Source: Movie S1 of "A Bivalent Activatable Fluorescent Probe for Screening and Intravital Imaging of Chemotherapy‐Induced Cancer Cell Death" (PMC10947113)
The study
The authors make Apotracker Red, a cyclic peptide dye designed to become fluorescent on binding phosphatidylserine exposed on apoptotic cells, and test it in cultured cells, drug screens and living mice with breast tumours.

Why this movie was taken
It is part of the intravital tests of the probe. Mammary tumours grow in MMTV-PyMT mice expressing cyan fluorescent protein (ACTB-ECFP). Some mice received cisplatin intraperitoneally; others were untreated. All received the probe intravenously (72 h after cisplatin in treated mice), and the gland was exposed by a skin flap for two-photon imaging. The file does not say whether this mouse was treated. No colour key is given; probably green is ECFP tissue, blue is second-harmonic signal, and red to yellow is Apotracker Red, alone or overlapping green. Single panel; printed clock 0 to 200 min, 31 frames, so about 6.7 min apart if evenly spaced. Scale bar length not stated for the movie.

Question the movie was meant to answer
Is there Apotracker Red signal in the living tumour, where is it, and does it change over the imaging period?

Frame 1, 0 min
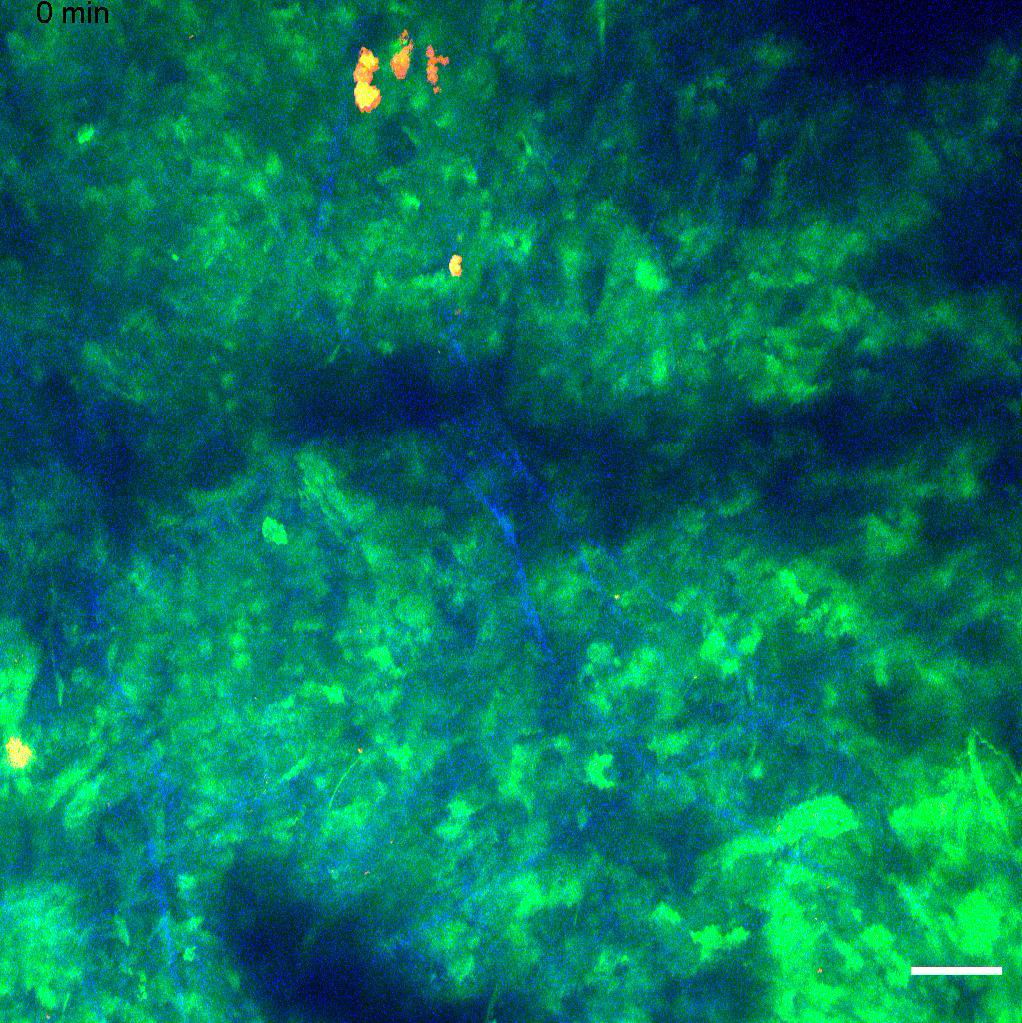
This is a living mammary tumour in which the PyMT oncogene drives the epithelium to proliferate, fed by vessels and held in a collagen-rich stroma that also contains fibroblasts and immune cells. The actin promoter drives ECFP broadly, so ECFP marks host and tumour cells alike and does not identify cell type. Healthy cells use flippases to keep phosphatidylserine on the inner membrane leaflet. In apoptosis, caspases inactivate flippases and activate the scramblase Xkr8, exposing the lipid as an "eat me" signal for macrophages. Apotracker Red, arriving through the blood, should light up where it binds that lipid.

At the start, most of the tumour is ECFP-positive and probe-negative, so detectable death is sparse and focal. Dense cell masses are crossed by thin second-harmonic strands, probably collagen bundles; the dark gaps between masses could be vessels, fat or tissue outside the focal plane. Probe signal is already present in a cluster of irregular, lumpy bodies, a small isolated body, and a patch beside strongly ECFP-positive tissue, with a few scattered specks. The lumpy outlines fit fragmenting apoptotic cells, but phagocytes holding dead-cell debris, ruptured necrotic cells or autofluorescence could look similar. One frame cannot show whether cisplatin caused these deaths.

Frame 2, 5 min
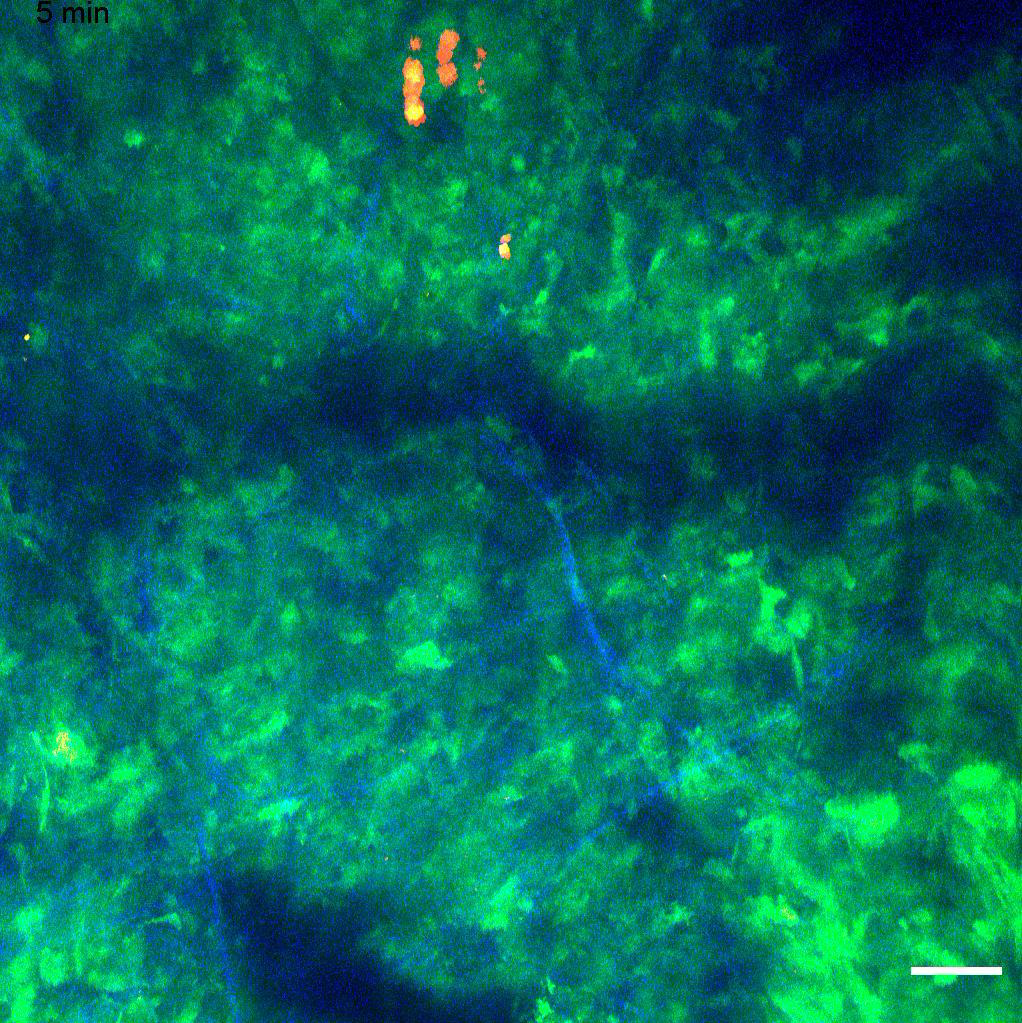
Over these 5 min the tumour slides as one piece and probably also tilts or shifts in depth, while its pattern of cell death stays much the same. The probe-positive cluster, the isolated body, the patch beside strongly ECFP-positive tissue and the main collagen strand all move sideways by a similar amount, so this is tissue displacement, not cell migration. Breathing, muscle tone or settling of the exposed gland are likely causes.

The probe-positive bodies keep their relative positions, which suggests material lodged in the tissue rather than cells carried in blood. Their outlines change: one cluster member is reduced to small pieces and the patch looks weaker. Apoptotic cells can fragment within minutes, but neighbouring ECFP-positive cells also change shape or vanish, so a different optical slice explains this more simply. The speck near one edge probably came into view with the shift. New phosphatidylserine exposure is therefore not established.

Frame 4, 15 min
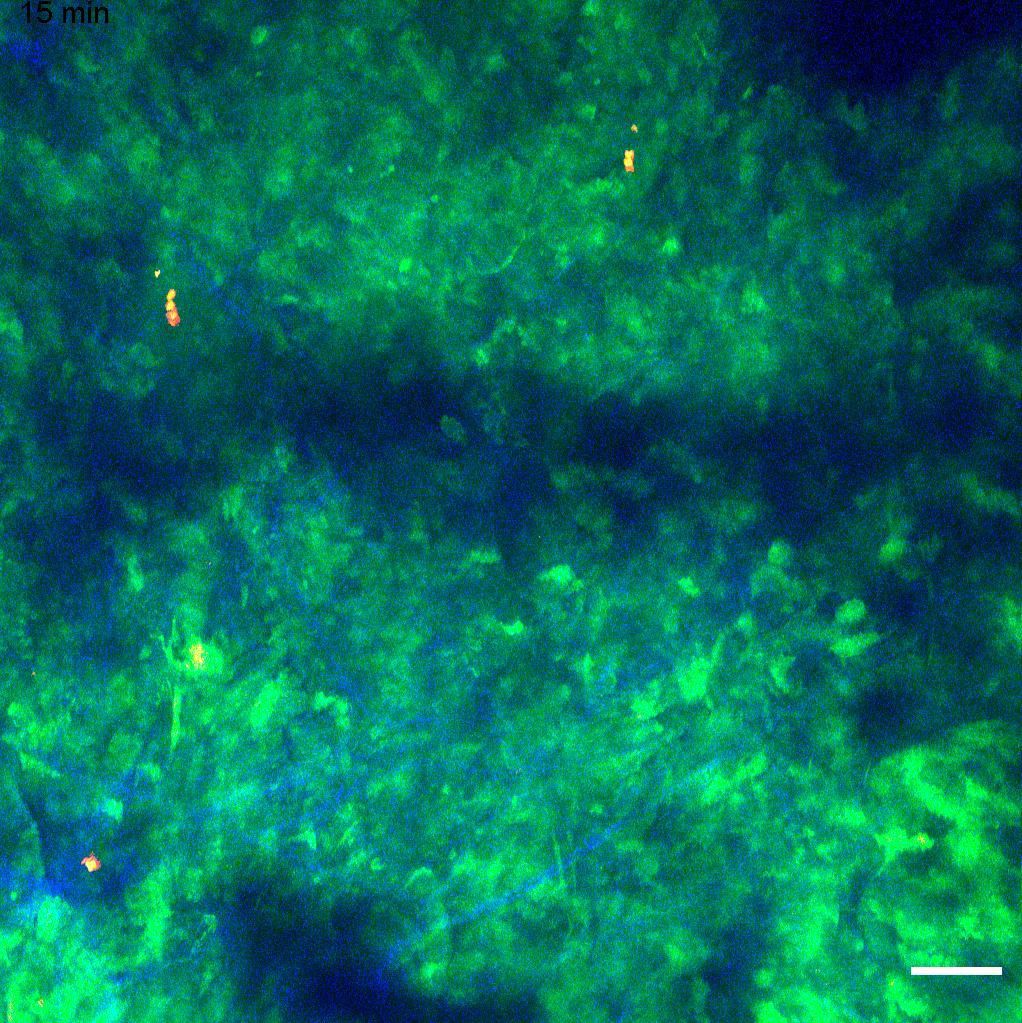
The tumour moves much further in these 10 min, mostly in the second half, and its optical section changes too. The dying-cell material it carries appears largely stable. The isolated probe-positive body, the patch beside strongly ECFP-positive tissue and a small focus in the brightest ECFP region are displaced almost equally, as expected for material held in tissue.

The patch nearly disappears around 10 min and then returns, while the main collagen strand fades out. That reversal supports the earlier reading that its weakening came from depth change, not loss of phosphatidylserine.

The large cluster is carried to the edge and lost from view, so its absence does not show clearance by phagocytes. A body near the collagen-rich margin comes from previously unseen tissue. Another lumpy body now lies beside the earlier edge speck, in tissue already in view. Newly exposed phosphatidylserine could explain it, but a deeper or shallower slice through an existing dead cell is at least as likely.

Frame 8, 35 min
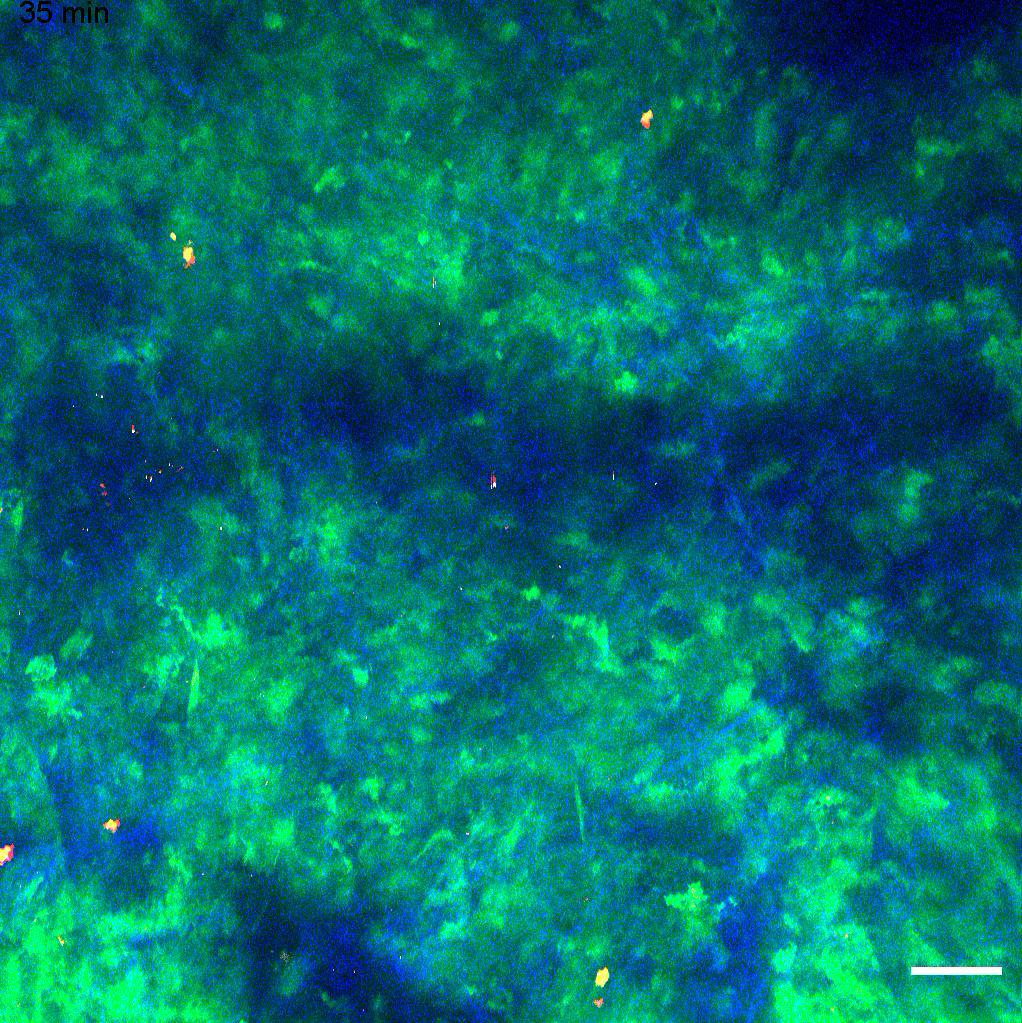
The tumour slips again as one mass between 25 and 30 min, then between 30 and 35 min changes mainly in depth, while its dead-cell material mostly persists. The three lumpy probe-positive bodies already in view are displaced similarly and remain detectable for these 20 min, so no wave of clearance is seen. A body at the lower margin enters at 30 min with previously unseen tissue. Another appears at a lateral margin only at 35 min, when the tissue has barely moved sideways, so refocusing or debris arriving above the tumour may explain it better than sliding.

The patch beside ECFP-rich tissue weakens at 20 min and is undetectable by 25, although an ECFP-positive cell patch remains at its place. A small depth change, clearance or probe loss could do this. A spindle-shaped ECFP-positive cell nearby carries weak, variable probe signal. By 35 min the curved, ECFP-bright lobule has lost its outline and its focus, suggesting another layer.

The second-harmonic background rises by about 20% everywhere, including the dark gaps, so changed detection or stray light is likelier than more collagen, though some fine strands do sharpen.

A small probe-positive group in the dark gap persists from 20 min, but many tiny specks appear there only at 35 min. They could be membrane fragments or blood-borne vesicles exposing phosphatidylserine; multichannel noise is equally plausible.

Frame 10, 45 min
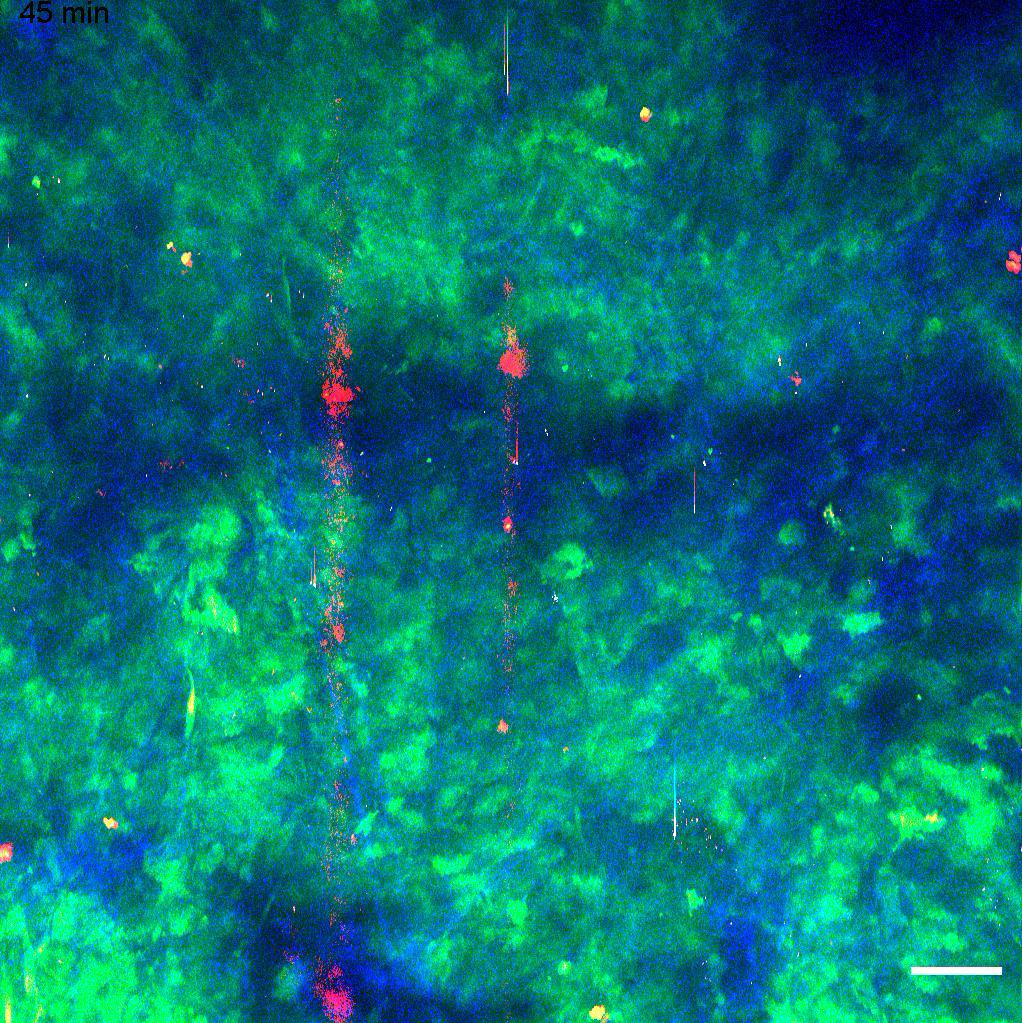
The tumour now lies almost still sideways, and its established dead-cell material persists: four lumpy probe-positive bodies hold their places for 10 min, with no sign of clearance. A fifth, deeper in the tissue margin, seems to jump between 35 and 40 min, but a fainter companion already lay almost where it appears, so a depth change may simply have swapped which fragment is in focus.

The ECFP-rich lobule regains a probe-positive focus at 40 min, close to where it carried one until 30 min. Lost only at 35 min and then restored, it more probably left and re-entered focus than marks a new death. A similar focus in another patch flashes at 40 min and is gone by 45. The first patch, dark since 25 min, also begins to show probe signal again. The spindle-shaped cell brightens abruptly in the probe channel at 45 min, although its ECFP outline was already visible. Debris uptake, transient lipid exposure by a living cell or a slightly different slice could explain it.

The long straight bands crossing both gaps and cell masses, with their blobs, are probably acquisition artefacts, not a burst of death. Two compact bodies, at a lateral margin and beside the dark gap, appear during this disturbance. As the background also rises again, newly arrived debris is possible.

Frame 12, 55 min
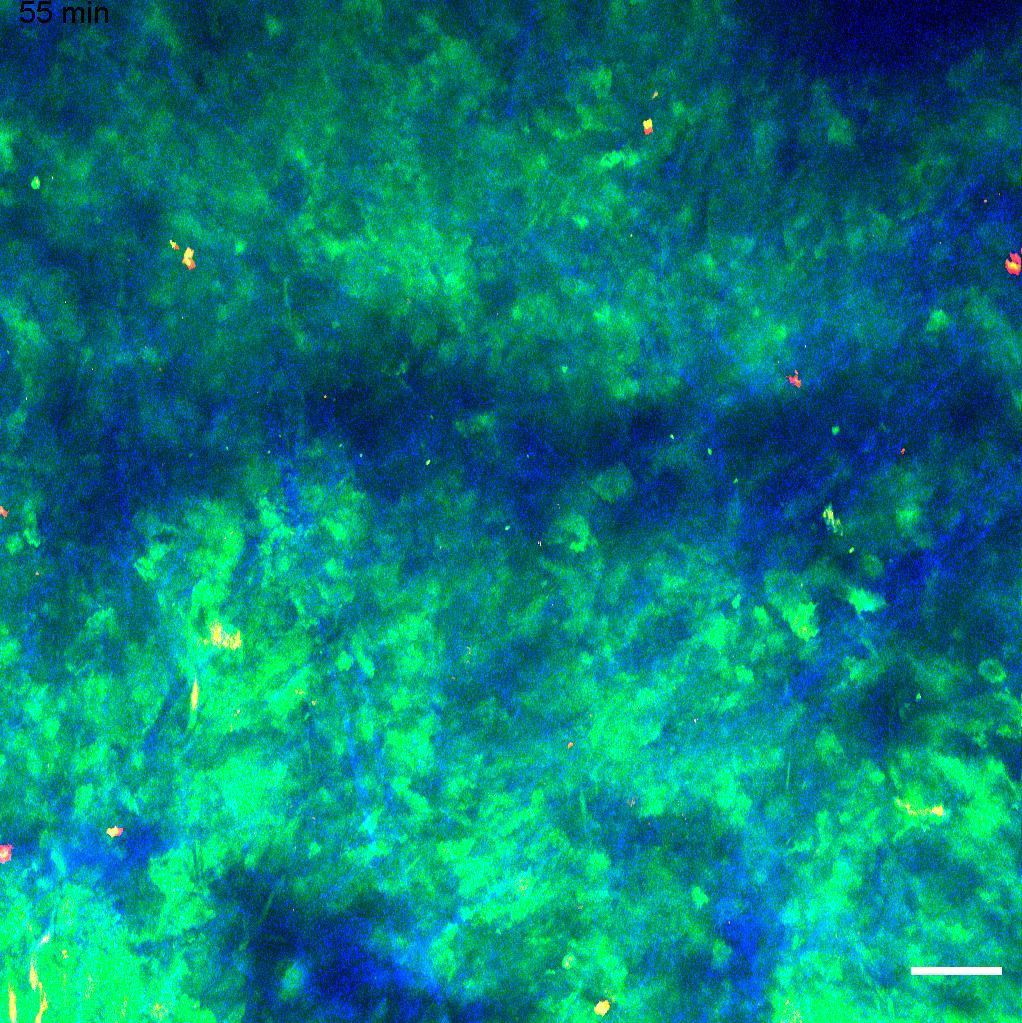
The tumour stays nearly still sideways, and its dead-cell material persists again: the lumpy probe-positive bodies at the margins hold their places, with no sign of clearance. The band blobs vanish by 50 min while these bodies remain, strengthening the artefact reading.

In the ECFP-rich lobule below the dark gap, a probe-positive focus becomes strong at 50 min and broader at 55. It occupies the cell patch that carried probe signal in the first 20 min, so it is probably the same material refocused rather than a new death. The other ECFP-rich patch keeps and broadens its focus, and the spindle-shaped ECFP-positive cell keeps the stronger signal it gained at 45 min. Near the lower margin, irregular probe-positive streaks in ECFP-bright tissue more than double in area at 50 min. Their shape suggests stromal or vessel-associated cells, or autofluorescence, more than fragmenting apoptotic cells. So many simultaneous gains, with a ring-like cell profile clearer by 55 min, favour a depth change.

Two small probe-positive bodies in the upper tumour change shape: one gains a third piece at 50 min that is not distinct at 55, the other ends with a separate speck. Fragmentation or handling by a motile phagocyte is possible, but refocusing or tissue motion during the scan could also do this.

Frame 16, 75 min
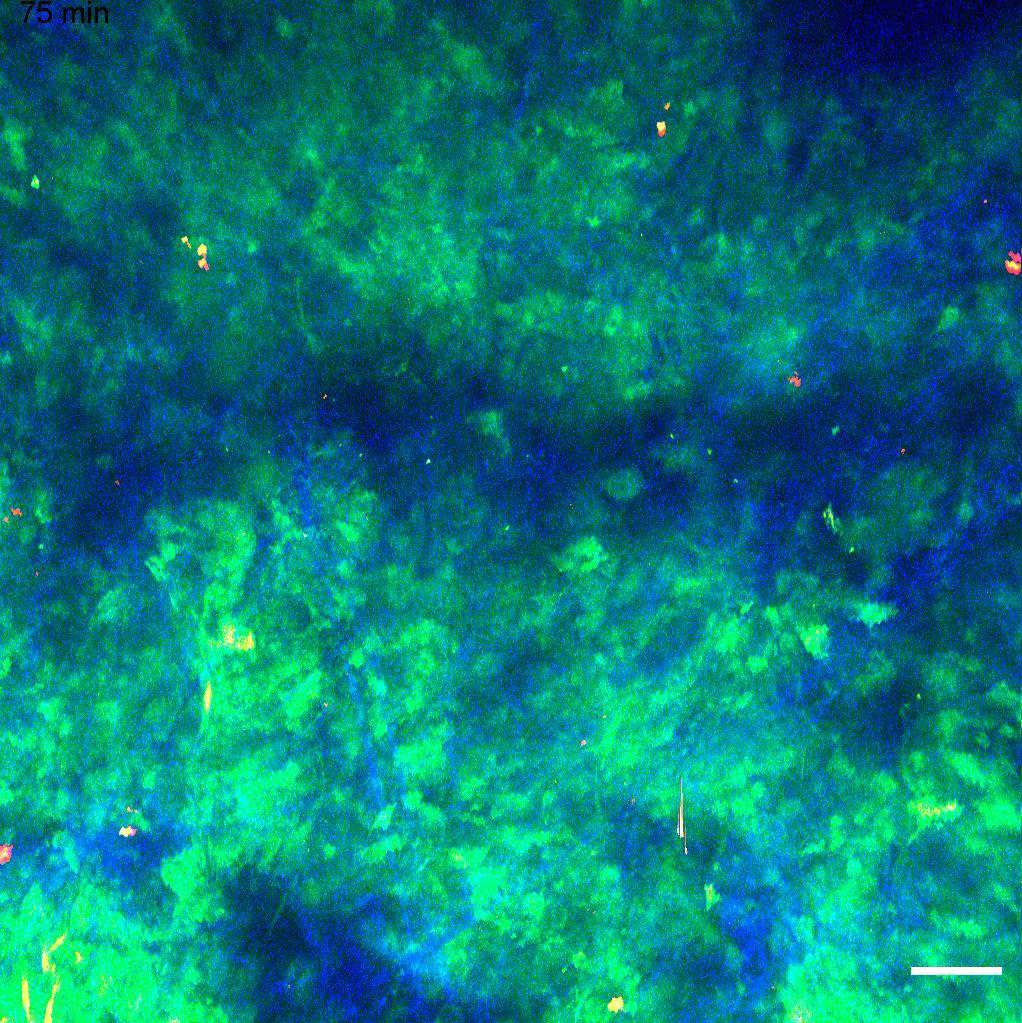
The tumour drifts sideways slowly over these 20 min, and its motion separates two sets of probe-positive bodies. The upper lumpy bodies, the focus in the ECFP-rich lobule, the spindle-shaped cell and one body near the collagen-rich margin travel with neighbouring ECFP-positive cells, as expected for signal lodged in the tissue. Three others, at two lateral margins and beside the dark gap, stay put while tissue beside them slides. These first appeared between 35 and 45 min, around the brightness change and scan bursts, so they are more probably debris that reached the surface, coverslip or optical path than dead cells within the tumour.

The lobule focus and spindle-cell signal persist for 20 min, so they are not momentary flashes, though dying cells and debris-laden phagocytes remain indistinguishable. The patch focus that flashed at 40 min is back from 60 to 75, again favouring refocusing over a brief death signal.

A mobile body gains a small separate piece at 75 min. The piece lies at almost the same offset as the satellite of the isolated upper body in that image, so tissue motion duplicating bodies during the scan is as plausible as fragmentation. The large probe-channel burst at 70 min follows a straight band and disappears within 5 min, so it is probably an artefact, not a wave of death.

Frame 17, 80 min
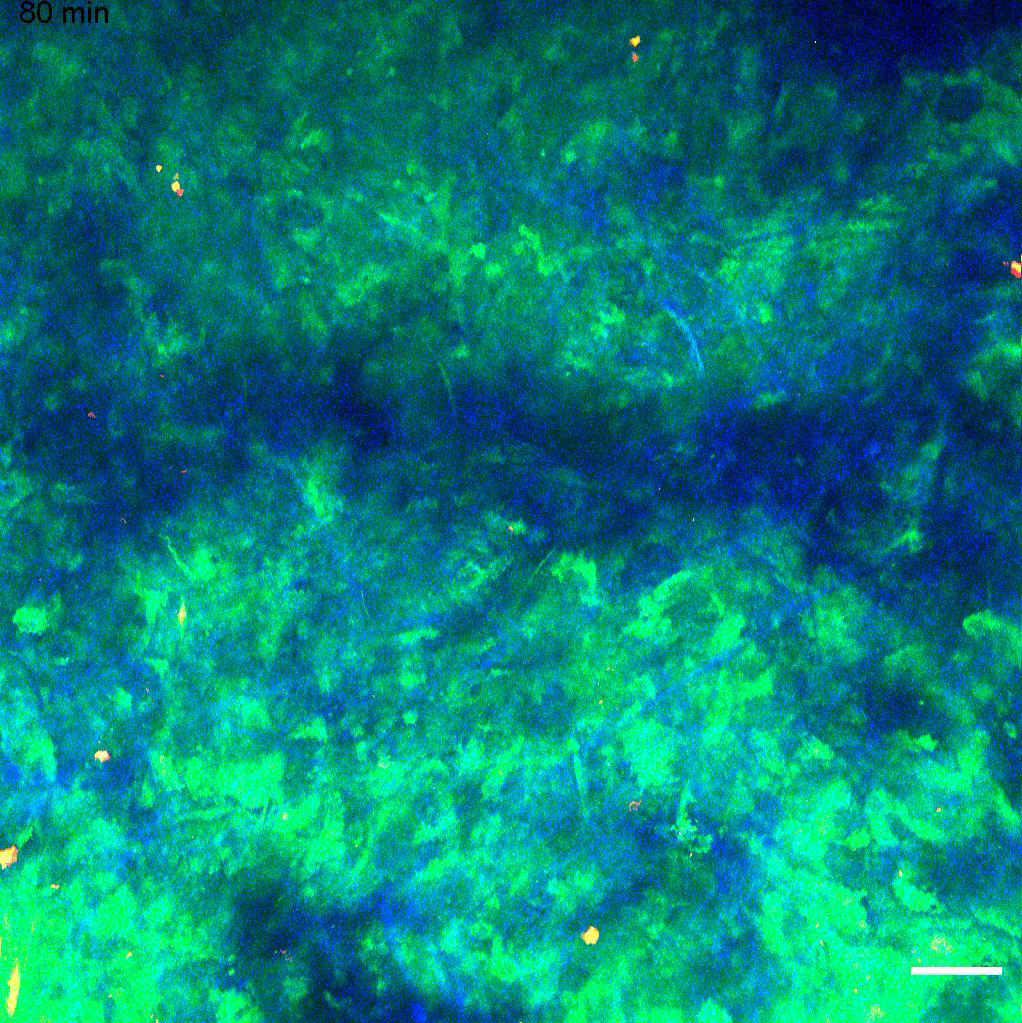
The tumour jumps as one mass in these 5 min and its optical section changes, but much of its dead-cell material persists. Both upper probe-positive bodies, the spindle-shaped cell and two lumpy bodies lower in the tumour shift almost equally, so they are probably lodged in the tissue. The two lateral-margin bodies barely move, supporting a separate layer at the exposed surface or coverslip.

The dark gaps also nearly hold their places while tissue slides past. This argues against vessels or fat within the tumour; they may be shadows cast by something overlying it.

The lobule focus disappears although an ECFP-positive patch remains near its expected place, the focus in the other ECFP-rich patch is lost too, and the spindle cell's probe signal dims. Clearance or loss of bound probe is possible, but a curved collagen strand and thin ECFP-positive processes have just appeared, so refocusing is likelier. One upper body is again split into two pieces of altered brightness; a depth change through two fragments, or tissue motion repeating one body during the scan, would produce this. The body bordering the gap is lost, without evidence of engulfment.

